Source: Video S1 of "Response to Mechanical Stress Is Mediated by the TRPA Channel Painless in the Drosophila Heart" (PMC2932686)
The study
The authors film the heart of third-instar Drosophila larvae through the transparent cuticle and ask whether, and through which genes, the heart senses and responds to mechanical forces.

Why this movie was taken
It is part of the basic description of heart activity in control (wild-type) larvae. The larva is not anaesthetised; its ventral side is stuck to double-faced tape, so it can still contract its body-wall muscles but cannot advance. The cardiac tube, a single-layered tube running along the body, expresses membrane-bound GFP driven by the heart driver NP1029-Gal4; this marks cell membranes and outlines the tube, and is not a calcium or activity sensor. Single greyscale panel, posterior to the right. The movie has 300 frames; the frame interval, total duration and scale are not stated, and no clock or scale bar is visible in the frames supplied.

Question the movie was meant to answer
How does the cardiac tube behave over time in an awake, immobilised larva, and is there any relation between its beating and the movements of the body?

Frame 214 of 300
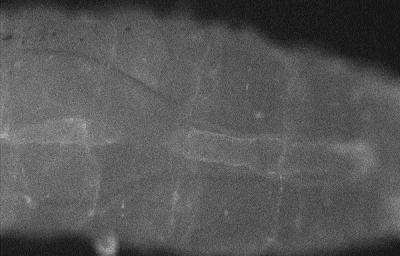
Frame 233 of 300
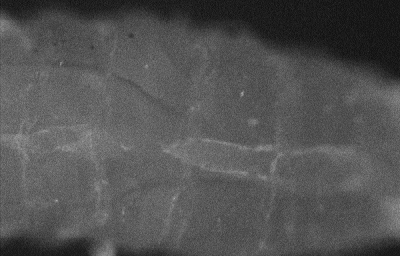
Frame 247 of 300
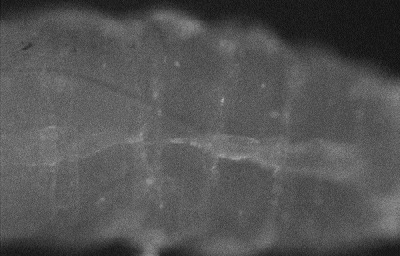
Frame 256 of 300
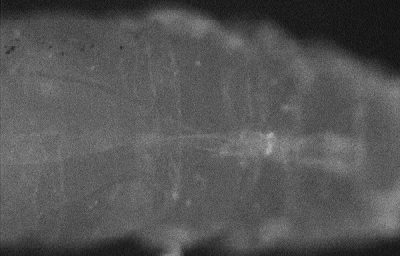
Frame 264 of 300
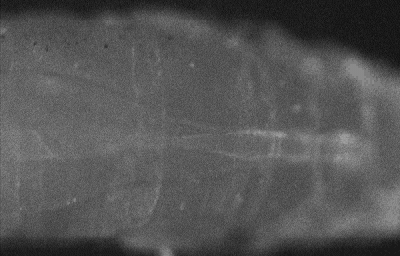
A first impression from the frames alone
The arrest begins before the tail and hindmost heart are compressed. Seen: when the expected beat near 245 fails, the hindmost segment border has moved only a little and the hindmost heart is near its earlier length. Mid-body and the lens-shaped forward part of the hind heart are already shortening strongly. The tail shortens clearly only around 256-264. From other work, pacemaking is largely posterior. Inference: local crowding of the presumed pacemaker end is a poor trigger. The signal may start in the more anterior chamber, in haemolymph pressure, or in nerves, and then act on the hind end.

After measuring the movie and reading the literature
Larval heart stops before its tail end shortens
In two of three filmed heart pauses of crawling fly larvae, the two probably from one animal, the heart gave its last beat before the body squeeze shortened its hindmost chamber, but in the third the hind heart was already shorter, so the order is not general and the trigger remains untested.

What speaks against a general claim comes first. In Video S3, a wild-type larva, the hind heart is about a fifth shorter before the last beat, and beating returns while the heart still looks strongly shortened. The paper itself reports that pressing posterior A6 stops all heart segments. No single-chamber loading, pressure or calcium measurement is available here, so the trigger is untested.

The observation holds for this movie, at 1 of 1 arrest onsets. The heart pauses as a body-wall squeeze travels from front to back. Tail beats come every 4-6 frames until 240; the beat due near 245 is missing and beating returns near 277. At the last beat the hindmost chamber is unshortened with either landmark I used; at the missed beat the estimates range from +2% to -7%, and clear shortening follows from about 247-252. The lens-shaped chamber in front is already 10-20% short at the last beat and 21-28% short at 244-245, depending on the landmark. Thus the pause is not before all heart deformation, only before shortening of the hindmost chamber.

The end of the pause adds something the first reader did not use. At both restarts in this movie, beating returns with the hindmost chamber near its shortest and the lens-shaped chamber back near its resting length (by eye). Beats appear at the tail first. In these waves crowding of the leading end seems neither needed to begin the pause nor enough to maintain it.

Across movies the order is seen at 2 of 3 measurable onsets. Video S6 repeats it, but its landmarks resemble those of S1 so closely that it may be the same larva; template matching shows a different wave and does not settle identity. The painless loss-of-function movies have no arrest to time.

My preferred explanation, about 0.45, is that deformation of the forward heart chamber stops the coupled tube through the painless-dependent response. Pressure or stretch on the whole heart is a close rival, about 0.35. A purely neural cause is less likely, as painless is required in the heart. 

The paper reports pauses during the wave and shows an m-mode from one A5 position. In what I read it does not give chamber-by-chamber order. Searches found nothing closer. What is left as new is small: a timing order in few waves, which many forward and backward waves in several larvae could confirm or overturn.

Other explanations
1. Haemolymph pressure or axial stretch on the whole heart, including the hindmost chamber, before it shortens. For: the heart landmark of the fourth border drifts forward 283 to 275 px over frames 215-239, i.e. possible slight stretch; swelling also causes pauses. Against: that drift is much smaller with the cuticle landmark; restart during strong tail compression. Not measured. About 0.35.
2. Nerve signal linked to the motor programme. Against: heart-specific painless knock-down abolishes pauses and heart-specific re-expression restores them. A permissive role remains. About 0.08.
3. Local load on the hind end that length does not show (rotation, height, alary-muscle pull). For: the tail shifts sideways from about 235 and the ring at the fourth border shows. Against: the ring also shows around 146-164 with normal beating. About 0.11.
4. Tail beats hidden by blur. Against: no beat at six positions between 242 and 276, while beats resume visibly in the same blurred tail. About 0.01.

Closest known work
Nearest, opened: PMC2932686. Same: pauses during the body wave, painless needed in the heart, local pressure stopping all segments. Left as new: only the order of chamber shortening around the last beat and the restart, in few waves. PMC9515499 (opened, passages): Piezo buffers the fly heart against mechanical stress; no crawling waves or chamber order in the passages read. PMC6097840 and PMC4637366 (not opened, abstracts only): backward and forward larval waves. Searches found nothing closer; the correction PMC3049799 was not in the collection.

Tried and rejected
Posterior-edge tracking in S6 jumps late in the movie and was not used for strain; S6 and S3 are judged by eye. First-border strain after frame 241 is a tracking jump. The first matching attempt printed nothing. Template matching of S6 to S1: best 0.64-0.67 with drifting offsets, against 0.85 between the two S1 waves, so not the same wave; same larva suggested by landmarks, unresolved. Hind-end rotation as trigger is disfavoured because the ring at the fourth border also appears without arrest. A general statement that hind compression never starts the pause was dropped because of S3.

